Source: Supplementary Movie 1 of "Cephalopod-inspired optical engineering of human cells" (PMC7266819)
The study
The authors transfect human embryonic kidney (HEK) 293 cells with a vector for histidine-tagged reflectin A1 (RfA1), a protein from the squid Doryteuthis pealeii. They examine the RfA1-based structures in the cells and the cells' optical properties.

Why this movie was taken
To follow RfA1-based structures in living cells over time. Live RfA1-transfected HEK 293 cells on a fibronectin-coated glass-bottom dish were imaged by transmission-mode low-coherence quantitative phase microscopy (633 nm light), about 24 h after transfection. There is a single greyscale panel and no fluorescent marker: grey level reports the phase shift of light passing through the sample, and darker means higher phase. In the matching figure the paper labels dark black spots as RfA1-based structures; other features are not labelled. One image per minute for about 2 h, played at 10 frames per second. No clock is printed. White scale bar 10 µm. Supplementary Movie 2 shows optical pathlength maps instead.

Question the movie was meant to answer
What, if anything, happens over time to the position, size and arrangement of the dark structures in these cells?

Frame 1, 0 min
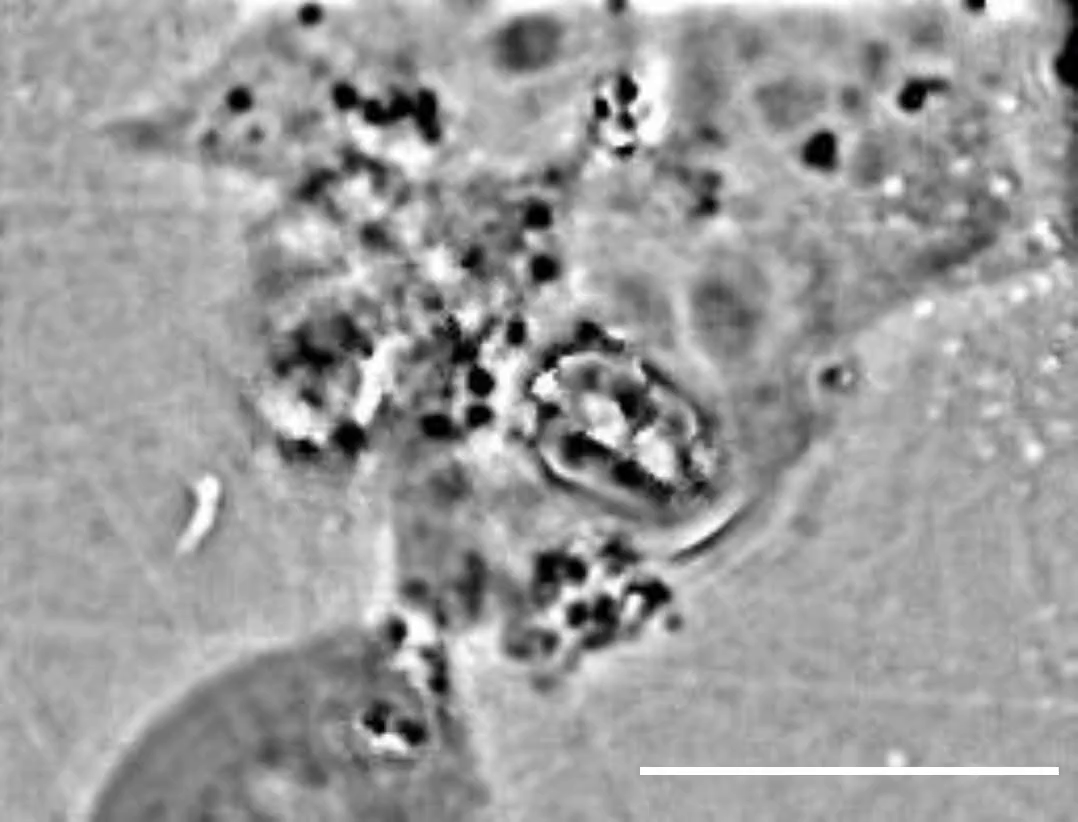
These HEK 293 cells have been made to express reflectin A1, a squid protein whose charged, aromatic-rich chains self-assemble and have an unusually high refractive index for a protein. In squid skin, reflectin packed into platelets or spheres scatters and reflects light, and neural signals can tune some of these cells. Human cells lack that specialised architecture, so reflectin made here probably condenses into aggregates in the cytoplasm. Because dense protein delays light, such aggregates should appear as compact high-phase bodies, and the movie asks whether they move, grow, fuse or stay put.

About a day after transfection, the cells already hold many discrete dark bodies, mostly about 0.5–1 µm across, so much of the assembly preceded filming. Some sit alone in the thin, spread cytoplasm; others crowd into clusters, notably in the central granular region and near the lower cell junction. The smoother, fainter grey ovals may be nucleoli. The large oval body with a mottled interior delays light more than almost anything else here (over about 350 nm in the companion pathlength map), so it is a thick or dense part of the large cell rather than a watery vacuole, and its inner mottling may partly be phase-recovery error. No low-phase seam divides the large cell from its upper-right neighbour; they may be closely pressed cells or two lobes of one. Without a fluorescent tag, lipid droplets or lysosomes could account for some of the dark spots, and touching spots may be separate particles or merging ones. Only later frames can show their dynamics.

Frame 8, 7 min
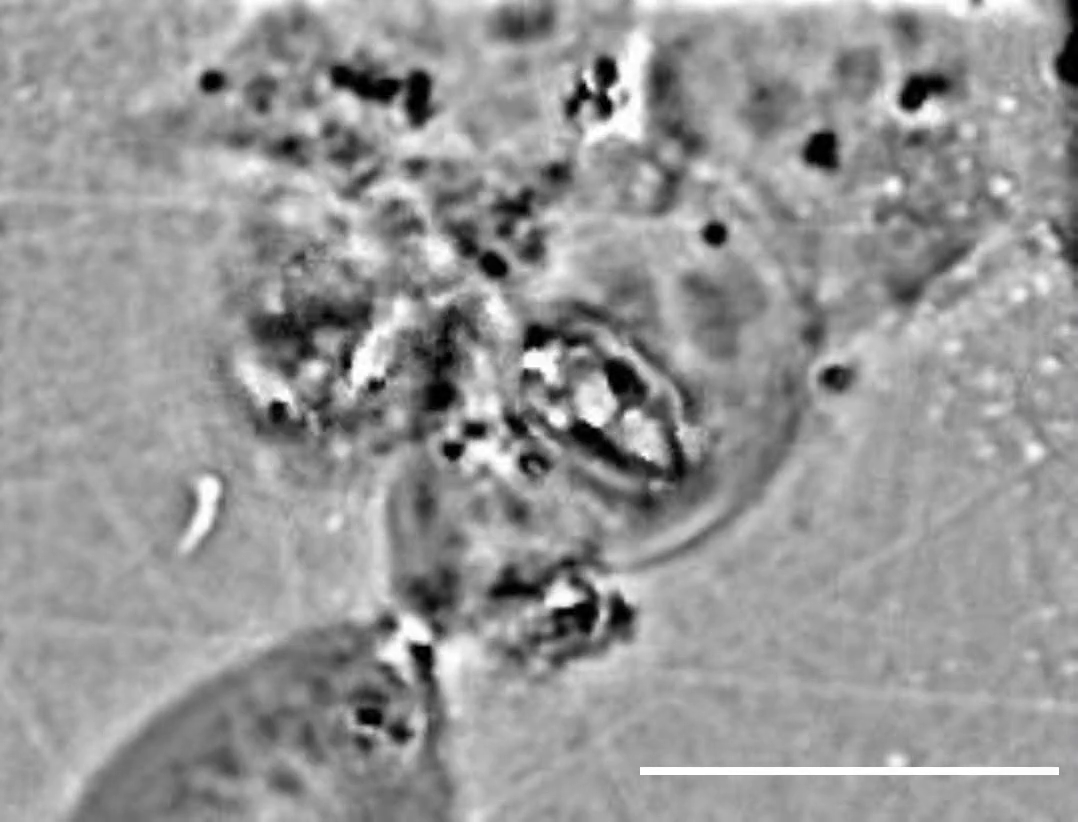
The dense bodies keep moving through the cytoplasm, but not all to the same degree. In the central granular region they rearrange from minute to minute: a diagonal row runs toward the cluster at the upper cell border for several minutes, then breaks up by 6–7 min. Meanwhile, the two bodies in the upper-right cell barely move and the short chain in the upper-left cell keeps its form, so stage drift cannot explain the motion. One lone body now lies above the paired grey ovals, about 2–3 µm from a spot last seen to their upper left at 5 min. If they are the same body, it crossed that distance in a minute or two. Motor-driven transport, cytoplasmic flow or random jostling could each do this; one-minute sampling cannot separate them.

The trio beside the mottled oval first becomes two larger-looking bodies, then several smaller spots, so contact or overlap is likelier than lasting fusion. The lower cluster shifts inward by about 1 µm and its spots become harder to resolve, probably as its cell margin retracts.

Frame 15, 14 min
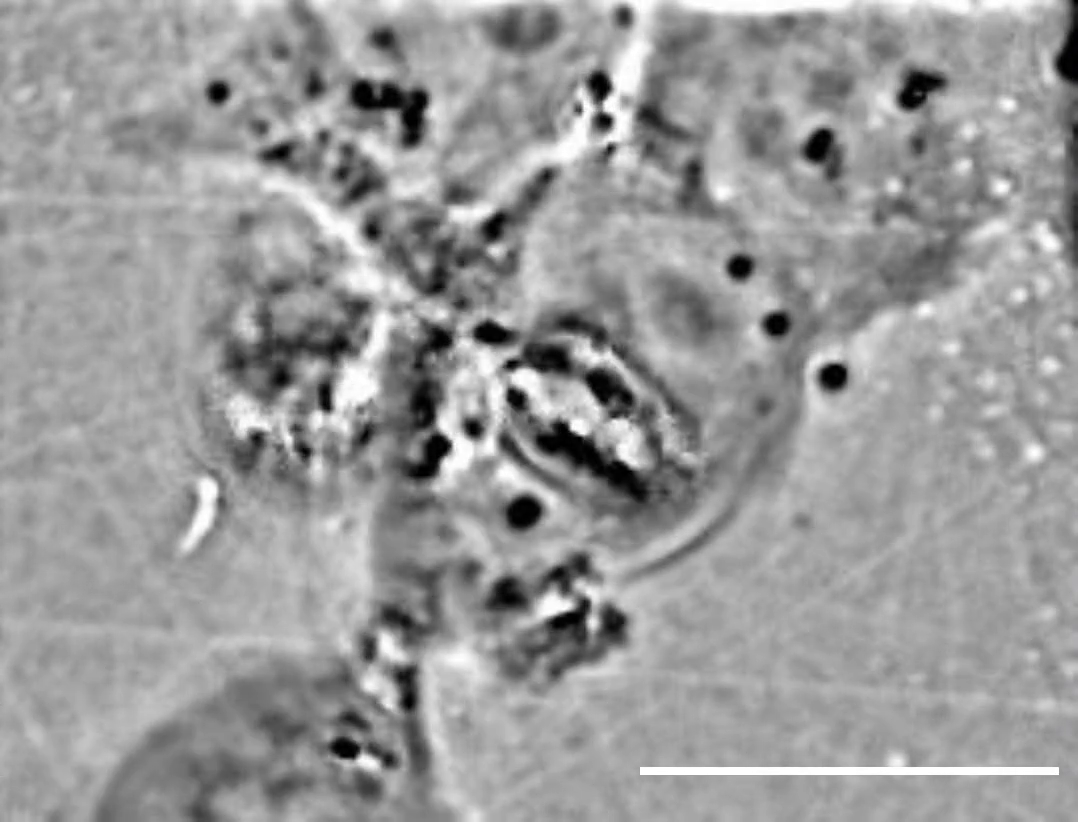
The large cell shuttles individual dense bodies around what is probably its nucleus. A second body leaves the granular region at about 8 min, meets the lone one above the grey ovals and touches it at 10 min, but the two do not fuse. By 11 min they are more than 1 µm apart, and they then travel in file along the curve toward the free edge, about 1.6 µm apart by 14 min. A speed near 1 µm/min and a shared curved path suggest cytoskeletal guidance or cytoplasmic flow more than free jostling. Their separation after contact suggests solid-like or membrane-bounded particles, not readily merging droplets.

The body at this cell's margin sharpens but stays in place, and those in the upper-right cell hardly move, so mobility depends on local surroundings.

Low-phase seams sharpen through the central region by 12–14 min, probably as neighbouring cells pull apart. It is therefore better read as a meeting place of several cells than as one cytoplasm. The lower cell draws back by about half a micrometre, mostly by 12 min, and its cluster moves inward with it.

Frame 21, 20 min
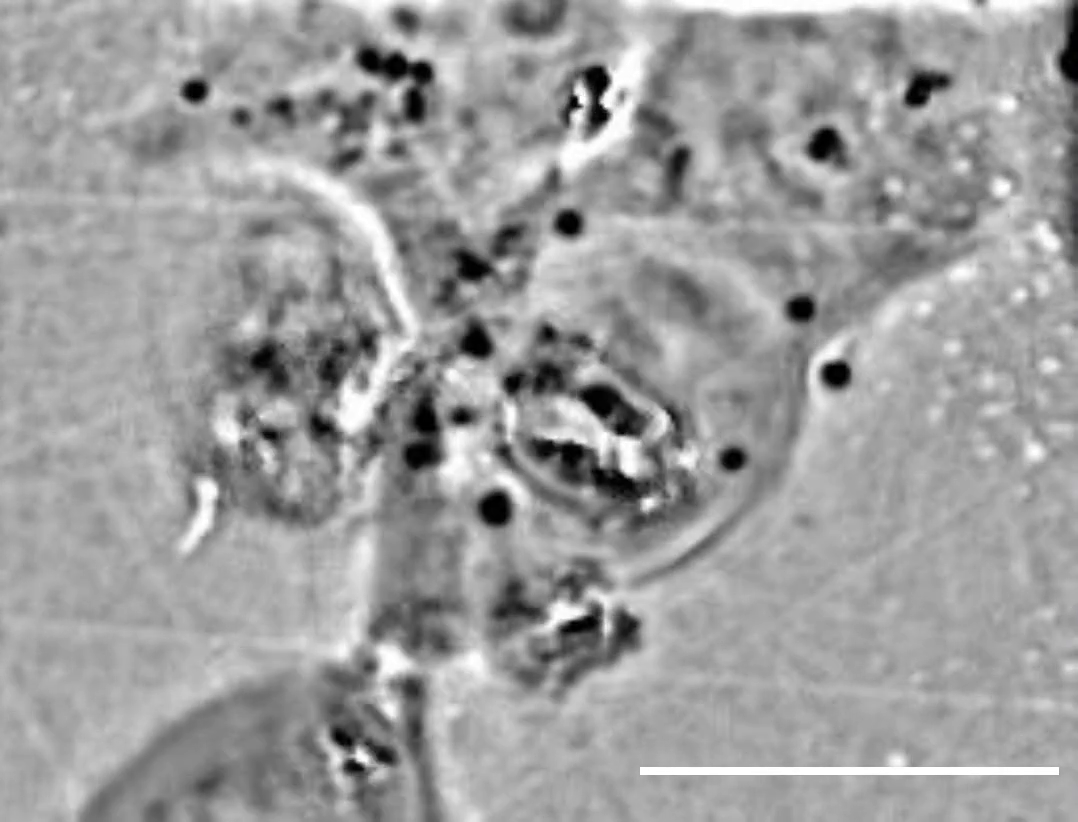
The large cell moves its dense bodies one at a time, in runs and pauses. The leading body continues around the probable nucleus for about 3 µm, then halts beside the mottled oval at 18–20 min. Its follower jumps nearly 2 µm by 15 min, then stalls near the free edge and edges back slightly, so they end about 4 µm apart. This weakens the idea of a uniform flow carrying both and favours intermittent motor transport, although local flows remain possible and the two could have swapped order between frames. Meanwhile another body leaves the granular meeting point after 17 min and reaches this cell's upper border by 20 min, covering nearly 2 µm in the last minute.

In the upper-left cell, the compact chain shifts away from the junction and opens into a bent row of distinguishable spots, more evidence that contact there is not fusion. The low-phase seam below becomes smoother and more continuous, probably as the neighbours keep separating. The body at the free margin still barely moves, so it may be tethered or even outside the cell.

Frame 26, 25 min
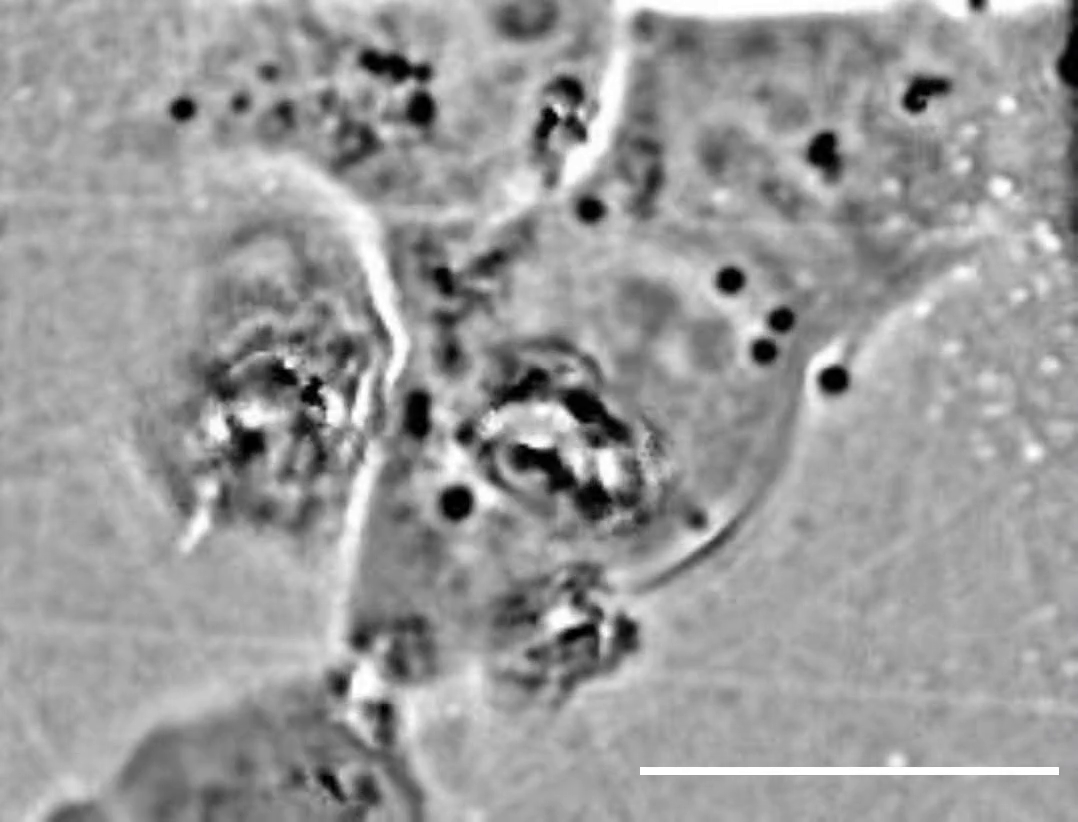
The large cell keeps sending dense bodies out of the granular meeting point, one or two at a time, along the same side of its probable nucleus. One appears above the nucleus at 21 min and another by 24 min, while the upper-border site stays occupied, apparently because newcomers replace those that leave. If so, each covers about 4 µm within a minute. Microtubule motors could easily do this, but identities are uncertain at this sampling.

The first arrival touches the body near the free edge at 22–23 min, yet both are distinct again at 24–25 min, with a third close by. They gather there without fusing. The body beside the mottled oval fades from 22 min as it nears the lower margin, perhaps leaving focus rather than dissolving.

The left cell's seam becomes continuous at 24 min, supporting separation. The lower cell retracts further, and a rounded lobe, probably a bleb, bulges from its edge at 24 min.

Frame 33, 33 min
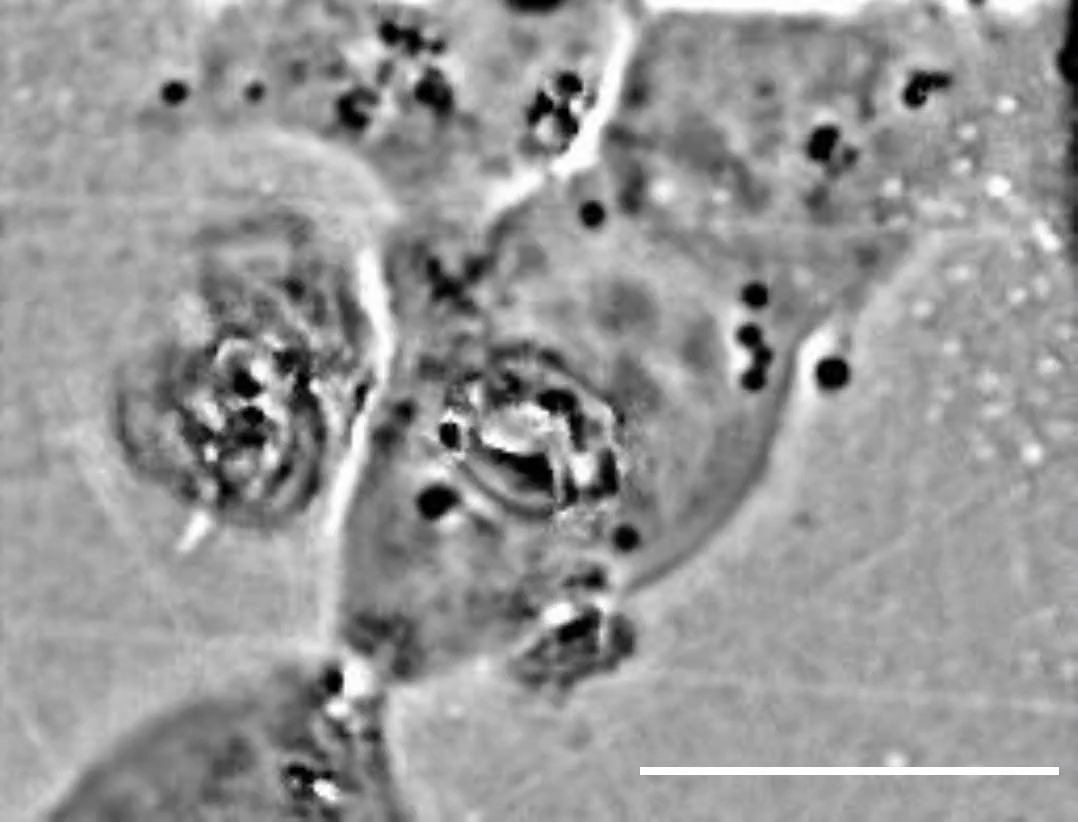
The large cell now gathers its dense bodies into a file between the probable nucleus and the free edge. The upper-border body appears to leave by 26 min, arcs over the nucleus and joins the group by about 28 min. Another emerges from the granular meeting point at 27 min, lingers until 31 min, then reaches the vacated border site by 33 min. This stop-and-go supply again fits motor transport with pauses, although the narrow space beside the nucleus may help trap the bodies. At 31–32 min one of the four stands about 2 µm back up the route while the others overlap as one larger mass; by 33 min all four are distinct again in a file, so even crowding causes no visible fusion.

The faded body beside the mottled oval probably sharpens again at 27 min, supporting a focus change over dissolution.

The left cell gathers its contents into a compact, high-phase core, as expected if it rounds and thickens, although the concentric whorl around it at 31–33 min may partly be phase-recovery error. The lower cell's lobe is gone by 26 min, but new ones bulge near the junction at 29 min and on its outer side at 31–32 min, as in a cell that blebs repeatedly.

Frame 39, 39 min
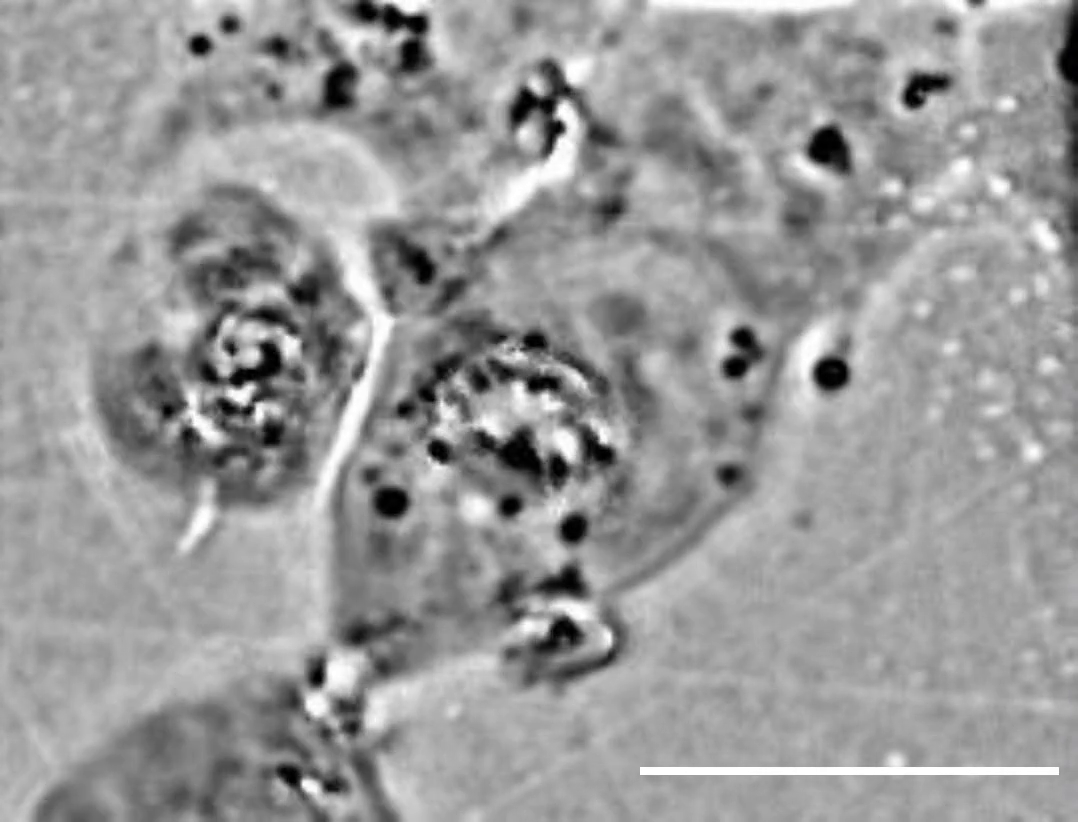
The large cell keeps relaying dense bodies around its probable nucleus, and now sends one onward from the group near the free edge. The upper-border body jumps about 1.7 µm by 34 min, pauses, then appears to join the group by 36 min. At 37 min one body lies about 1.6 µm further along the edge and stays nearby. The others overlap and separate again, so the gathering looks like a waypoint rather than a trap, and still shows no lasting fusion. Runs and pauses continue to favour motor transport.

Beside the mottled oval, the largest body shifts about 1 µm outward while another moves beneath it. The oval's smooth rings give way to granules by 38–39 min, but this is the thickest part of the cell, where phase recovery breaks down, so its contents need not have moved.

The upper-left cell's bodies shift away from the junction together, suggesting cell movement. Yet the seam's upper part disappears from 37 min, so separation there is not one-way; the neighbours probably touch or overlap again. The left cell becomes lobed, while the lower cell shows faint lobes at 35–36 min and a distinct round one only at 38 min, probably blebs.

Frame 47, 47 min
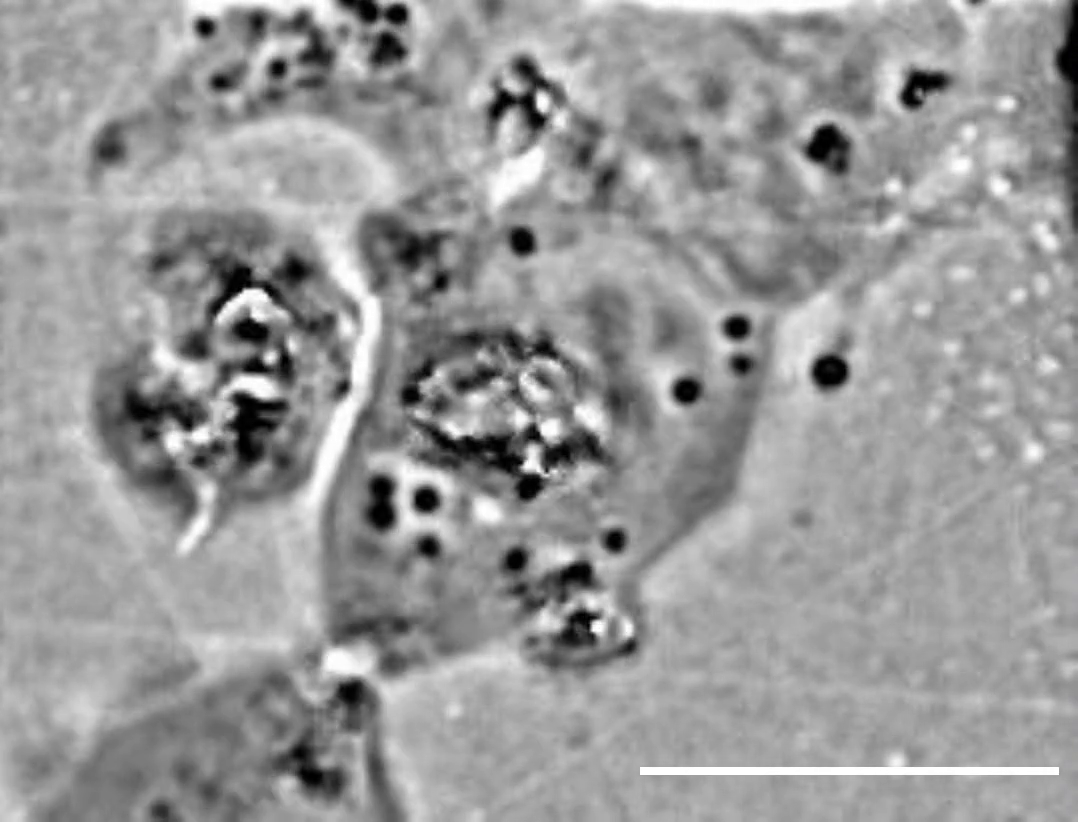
The large cell now passes its dense bodies beyond the waypoint, along the free edge and under the mottled oval, so the one-sided relay is becoming a circuit around the cell. Two bodies lie along that edge at 42 min and reach the lower margin by 44 min, in steps of up to about 1.5 µm per minute. The body already there probably moves on toward the left margin, where by 46–47 min it lies beside a touching pair and another body from the oval's rim. These four stay distinct, so arrival still does not mean fusion. A further body appears at the oval's upper-left side at 43 min, pauses, then reaches the upper border by 47 min. It may have come round the oval or from the granular junction; the frames cannot tell. The shared direction revives directed flow as an explanation, but the pauses still fit motor transport.

The upper-left cell's bodies spread out, and its margin darkens and extends around the left cell by 46–47 min, probably a protrusion. The body outside the free edge stays still.

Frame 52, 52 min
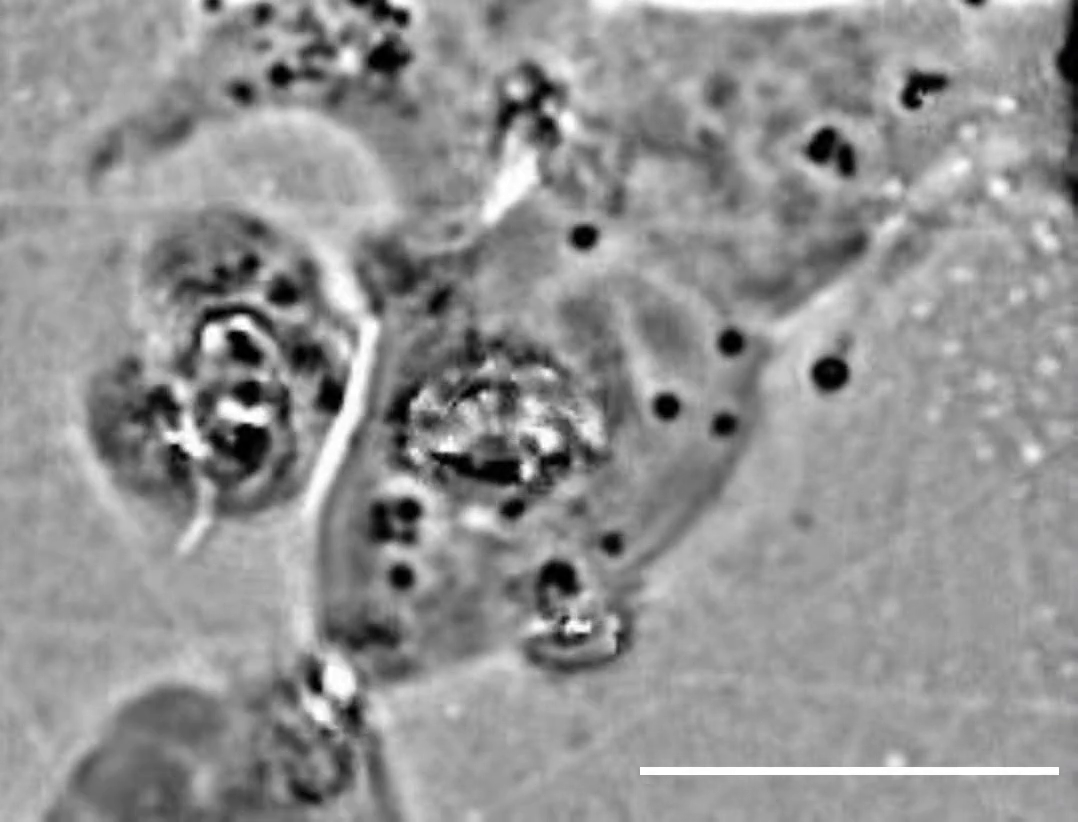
The large cell now runs at least one dense body back and forth along its free edge. The uppermost of the three gathered there moves about 1.5 µm toward the lower margin by 49 min, is back near its start at 50 min, then down and up again, while its two neighbours stay almost still after 48 min. Even if identities swap, something reversed, which weakens a steady one-way circuit and favours opposing microtubule motors, though local flow could also oscillate. The upper-border body pauses before moving about 1.3 µm over the nucleus in the last minute.

Near the left margin, a body from below the mottled oval joins the group at 50 min; four of the five then pack tightly but remain distinguishable at 52 min. In the upper-right cell, one dark mass opens into at least two lobes from 50 min, so it was probably a cluster, not a single body.

The lower cell extrudes a smooth lobe about 4 µm wide at 51 min, which draws in by 52 min, as a bleb would.

